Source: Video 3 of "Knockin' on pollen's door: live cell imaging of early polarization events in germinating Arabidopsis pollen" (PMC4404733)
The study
The authors germinate Arabidopsis thaliana (Col-0) pollen in vitro on agarose medium containing epibrassinolide, and film fluorescent marker lines by spinning disc confocal microscopy before and during germination and pollen tube growth.

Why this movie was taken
To follow ARO1-GFP, expressed from its own promoter, in one representative pollen grain. ARO1 is a protein needed for polar tube growth; the authors use the fusion as a marker of vesicles. Each frame is a thresholded maximum projection of 11 optical slices, not the raw signal. Red: the 70% threshold, representing the pollen cytoplasm. Yellow: the brightest 0.5%, the ARO1-GFP maxima; thresholds come from all frames together. Cyan: pollen and tube outlines from successive time points, overlaid, so later shapes are visible from the start. White arrowheads and green arrows, added by the authors, mark maxima before and after germination, respectively. Frames are 3 min apart. The clock shows minutes, from -36 to 27; 0 is the last frame before the tube emerges. Scale bar 10 µm.

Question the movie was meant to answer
Where and when do ARO1-GFP maxima occur in the grain and tube, relative to germination and tube growth?

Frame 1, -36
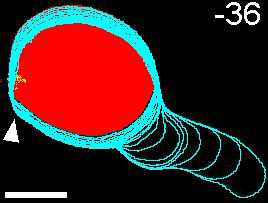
The system is a single Arabidopsis pollen grain: a vegetative cell that carries two sperm cells and is encased in a tough wall. In general, a hydrating grain builds turgor, reorganises its actin and chooses one site at its surface. Secretory vesicles then deliver membrane and wall material there until the wall gives way and a tip-growing tube emerges. ARO1, an armadillo-repeat protein, is known from other work to be needed for this polarised growth and for normal actin organisation. Here its GFP fusion serves as a vesicle marker, so its maxima should show where vesicles gather, and the movie asks whether they mark the exit site before the tube appears.

At 36 min before the last pre-emergence frame, the grain is ungerminated, its cytoplasm forming a smooth ellipsoid of roughly 24 by 20 µm that is partly hidden under the overlaid outlines. It reaches slightly past all of these outlines on the side away from the future tube and stops short of them on the exit side. The cell therefore already fills about its later volume but sits slightly displaced, which gives no sign of coming swelling. The outlines also reveal where the tube will emerge. The only ARO1-GFP maximum is a small, patchy cluster at the cortex, nearly opposite that site. ARO1 is therefore already unevenly distributed, but its strongest accumulation does not yet predict the exit point; it may be transient.

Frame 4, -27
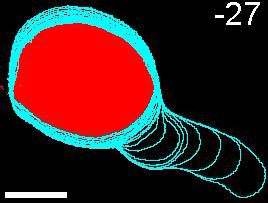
The grain disperses its early ARO1 accumulation without building a new one. The cortical cluster opposite the future exit site becomes slightly denser at -33 min, then falls below the maximum threshold by -30, leaving only a few isolated specks, and it has not re-formed by -27. The earlier suggestion that it was transient therefore holds. Loss within one 3 min interval does not require protein turnover; more likely, the vesicles carrying ARO1 were redistributed along actin by streaming, or fused while the protein left the membrane. Because only the brightest 0.5% is shown, a modest fall could be enough, and ARO1 may remain there at a lower level.

The grain's edge draws in slightly on the side away from the future tube while it advances on the exit side, so the cell seems to shift its position by a fraction of a micrometre rather than swell all round. No maximum has appeared at the future exit site. This fits a cell whose polarity is still unsettled, probably trying out and abandoning cortical sites, though one short-lived cluster cannot prove that; the opposite cortex could also have a transient role of its own.

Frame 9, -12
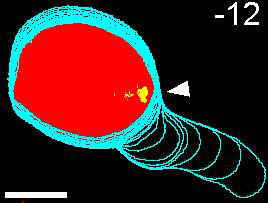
The grain now gathers ARO1 near the side where the tube will emerge, while still ungerminated. The last specks at the old, opposite site linger until -21 min and are gone by -18. No maximum is visible at -18 or -15, then at -12 a compact cluster about 2 µm across appears just inside the cortex, with smaller specks trailing inward. It lies beside one edge of the future tube base rather than at its centre, so polarity is probably close to its final position but not settled. In other Arabidopsis pollen, patches of the ROP activators GEF8, GEF9 and GEF11 also form within 15 min before germination, and about half lie slightly to one side of the final exit site (PMC12043234).

Appearance within 3 min favours recruitment of existing ARO1, probably on vesicles delivered along actin and held near the cortex, over new synthesis. The inward specks could be vesicles on the way in or out; 3 min sampling cannot tell, nor show that cargo moved across from the old site.

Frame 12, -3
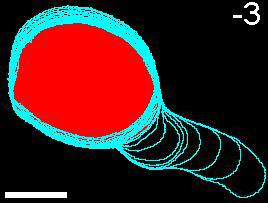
The grain delivers ARO1 to the same flank of the future exit site in short pulses rather than building a lasting store there. The cluster has fallen below the maximum threshold by -9 min. A smaller one, roughly 1 µm across, appears at -6, about 1 µm closer to the cortex, and is gone again by -3. This return to almost the same place suggests that the flank is now a favoured cortical domain, unlike the abandoned opposite site. However, the gaps weaken my idea that vesicles are stably held there. Vesicles probably arrive in bursts, then fuse or recycle; either would lower the local peak without changing total ARO1.

By -3, slivers of cytoplasm show between the overlaid outlines at the future tube base, where they were hidden at -12. The cell is thus probably starting to bulge locally, as turgor pushes against a weakening wall. This slight protrusion accompanies no ARO1 maximum, so any contribution from the earlier pulses remains a guess.

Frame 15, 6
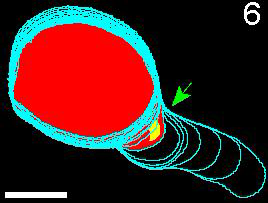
The grain germinates: its cell surface pushes out as a shallow dome at 3 min, and by 6 min the dome has advanced roughly another 2 µm at its furthest point. ARO1 now moves its strongest accumulation into the emerging tube. At 0 and 3 min, only sparse specks rise above threshold, inside the grain beside one edge of the tube base. By 6 min, a dense cluster about 1.5 by 3.5 µm fills part of the bulge, just behind its leading edge.

This cluster is larger than the -6 pulse and forms only once the bulge is visible, so the first protrusion needed no co-localised maximum. Probably, turgor opened the yielding wall first and secretory traffic then concentrated there, although 3 min sampling could miss a brief earlier pulse. The cluster sits off-centre, where the dome advanced furthest. That fits local vesicle delivery steering growth, but vesicles could equally be collecting where the wall already yields fastest.

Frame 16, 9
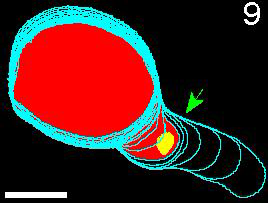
The young tube keeps its ARO1 pool at the front as it grows, the first sign of a maximum that persists rather than pulses. From 6 to 9 min the dome advances up to about 2.8 µm (roughly 0.9 µm/min) and becomes rounder. The cluster's centre moves about 2.5 µm with it and its area doubles, from about 4 to 8 µm². Nearly all of it now occupies space that lay outside the cell at 6 min, so the pool has travelled with the growing front rather than spreading from a fixed base. It still sits about 0.7 µm behind the leading edge, so the cell is probably replenishing the pool as the front moves. Vesicle delivery along actin, balanced by fusion and recycling, would do this, though the vesicles could also be carried forward with the cytoplasm.

The cluster remains off-centre, close behind the region of greatest advance, which strengthens the link between ARO1 and growth direction without showing which leads. Because the pool enlarges, delivery must currently exceed losses by fusion or retrieval, unless ARO1 already present is simply being concentrated there. A larger pool need not by itself mean faster growth.

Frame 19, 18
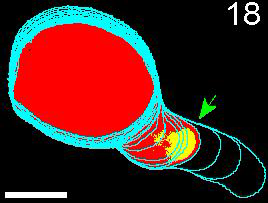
The young tube slows while enlarging its ARO1 pool, then switches to faster forward growth. Its tip advances only about 0.7 µm to 12 min and 0.5 µm to 15 min, while the dome also widens. The pool expands from about 3 by 3.5 µm to 5.5 by 6 µm. From 15 to 18 min the tip advances about 2 µm, now mostly along the later tube axis. The pool shifts forward with it, staying about 0.7 µm behind the front and filling most of the apex's width.

This order supports the earlier idea that vesicles accumulate when delivery outpaces fusion. Increased secretion, or softer apical wall yielding to turgor, may then release growth, though the cause is not shown. By 18 min the pool's rear has largely cleared from the base, so ARO1 is kept apically rather than left behind. A ragged trail toward the grain may be vesicles arriving or recycling. In other angiosperm tubes, actin-driven flow similarly maintains an apical vesicle cone.

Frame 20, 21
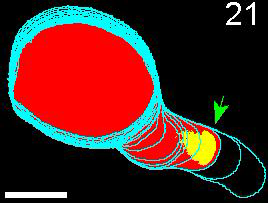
The tube is now in fast, strongly polarised tip growth, carrying its ARO1 pool forward almost in step with the apex. The tip advances about 3.3 µm, or 1.1 µm/min, against roughly 2 µm in the previous interval. Its flanks near the grain barely widen, so expansion is confined to the apex, presumably because the older side walls have stiffened while the tip wall still yields to turgor.

The pool stays similar in overall extent, about 25 µm², and keeps within about 0.6 µm of the front. Roughly half of it occupies space outside the cell at 18 min. Across the tube it lies somewhat closer to one flank, about 1 µm away against 1.5-2 µm on the other. Faster growth without a larger pool suggests that vesicle delivery now roughly balances fusion and recycling, so pool size alone does not set speed. The ragged rear trail has shrunk to a short fringe, leaving a compact pool that is broad at the front and tapers backward. This resembles the inverted vesicle cone of other angiosperm tubes, though actin flow is not visible here.

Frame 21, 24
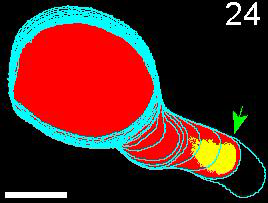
The tube keeps its fast tip growth, and its ARO1 pool now lengthens backward as well as following the apex. The tip advances about 3.5 µm, near the previous rate, with almost no widening behind it. The pool's front stays about 0.7 µm from the leading edge, but its ragged rear moves only about 1.5 µm, so it stretches from roughly 7 to 8.5 µm along the axis and its area grows by about a third. Vesicle supply or retrieval probably now exceeds fusion slightly, though cytoplasm lagging behind the apex would also stretch the pool. Because growth barely changed while the pool enlarged, speed and pool size again appear only loosely linked.

The pool has also crossed toward the opposite side of the tube: it now lies about 0.9 µm from that flank and 1.6-1.8 µm from the one it lay nearer at 21 min. The newly added tip tilts about 10° toward the same flank, so the tube is probably beginning to turn. The shift of ARO1 therefore accompanies a change in growth direction, consistent with targeted secretion steering growth, but 3 min sampling does not show which came first.

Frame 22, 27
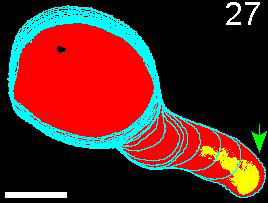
The tube turns further and speeds up, advancing about 4.9 µm at its furthest point (roughly 1.6 µm/min), its fastest step yet. The new apex bends toward the flank where ARO1 was already biased at 24 min, so vesicle position and growth direction stay linked. However, the tip had begun to tilt by 24 and swings only about 10° more now, so the movie shows a gradual turn with ARO1 on its inner side, not targeting that clearly comes first.

The broad pool is drawn out into an apical cap about 4 by 5 µm, still hugging the inner side of the turn, with a thinner trail running back along the tube's centre. Its total area is almost unchanged although it reaches further, about 11 µm along the axis. The cell has thus probably rearranged ARO1 rather than consumed it: fusion at the faster apex may be matched by delivery, while stretching or retrieval draws material backward. The central trail matches the backward vesicle flow known from other angiosperm tubes, though its direction is not visible here.

A gap about 1 µm across, below the cytoplasm threshold, opens in the grain, far from the tube. A smaller gap near the far cortex at 15 min had closed by 21, so this one may be brief too. It may be a vacuole, since wild-type Arabidopsis pollen forms enlarged vacuoles opposite the germination site (PMC11712023), or local thinning of ARO1 as cytoplasm moves into the tube.

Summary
Pollen germination turns a rounded cell into a tip-growing one: vesicles deliver membrane and wall material to one site, and turgor stretches the yielding wall there. ARO1, known from other work to be needed for polar growth, serves here as the vesicle marker. The ungerminated grain first held a small cortical ARO1 cluster nearly opposite the future tube (-36 to -33 min), with specks lingering until -21, while its outline shifted slightly toward the exit side without clear swelling. Brief clusters then appeared beside the future tube base at -12 and -6, with none above threshold between. The cell probably began bulging locally by -3, and a shallow dome emerged by 3. By 6, a dense ARO1 pool sat inside it and persisted. The pool grew from about 8 to 27 µm² while the tip slowed (9-15), then followed the apex at about 0.6-0.7 µm behind the front as growth reached 1.1 µm/min by 21. By 24 the pool had enlarged to about 34 µm² and moved toward one flank as the tube began to turn. By 27 the tube was turning further at roughly 1.6 µm/min, with the same pool area redistributed into an apical cap and a central rear trail. Delivery, fusion and recycling probably set pool size, but none was seen directly.

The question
The movie answers clearly for this grain after germination and partly before it. Before emergence, ARO1 maxima are small, intermittent and cortical: opposite the exit site at -36 and -33, then at its flank at -12 and -6. At 0 and 3, only specks remain near the tube base. From 6 onward, every frame has a strong maximum in the tube, close behind the growing apex (9, 21 and 27 above). The flank clusters therefore preceded germination near the exit site but did not mark its centre, and whether they specify it is unresolved. The shared threshold favours the bright late pools and could hide weaker early ones, and this is one grain without a second vesicle marker.

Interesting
First, ARO1 maxima switched sides before germination and came in pulses at one flank, which may be a search for a polarity site. The ROP activators GEF8, GEF9 and GEF11 behave similarly near the exit site: they accumulate briefly within 15 min before germination, often slightly to one side, disappear, and return when growth starts (PMC12043234). The opposite-side cluster may be different: in the same study's F-actin movie, a grain gathers F-actin at the cortex opposite the later tube, though at 0 min rather than -36. Confidence is low to moderate: the clusters are clear, their meaning is not. Image many grains every few seconds with ARO1 beside active-ROP and F-actin reporters, and test whether low-dose latrunculin, which disrupts actin, abolishes the pulses.

Second, the pool grew while the tip slowed, then growth accelerated without a further immediate rise in the pool. Vesicles may accumulate when fusion lags, then supply faster expansion; in oscillating lily tubes, secretion likewise rises before growth rate (PMC5371762). Confidence is moderate for the order, low for the cause. Correlate raw ARO1 intensity with tip speed, alongside a membrane-fusion or pectin reporter, and perturb exocytosis.

Third, the pool crossed from nearer one flank at 21 to nearer the other at 24, and the tube turned toward that second flank, gradually, over 21-27. Targeted secretion may steer turning, although a cell already turning could collect vesicles there. Confidence is low from one turn. Measure the lag over many turns at higher frame rate, or activate ROP with light on one flank and ask whether ARO1 and growth follow.

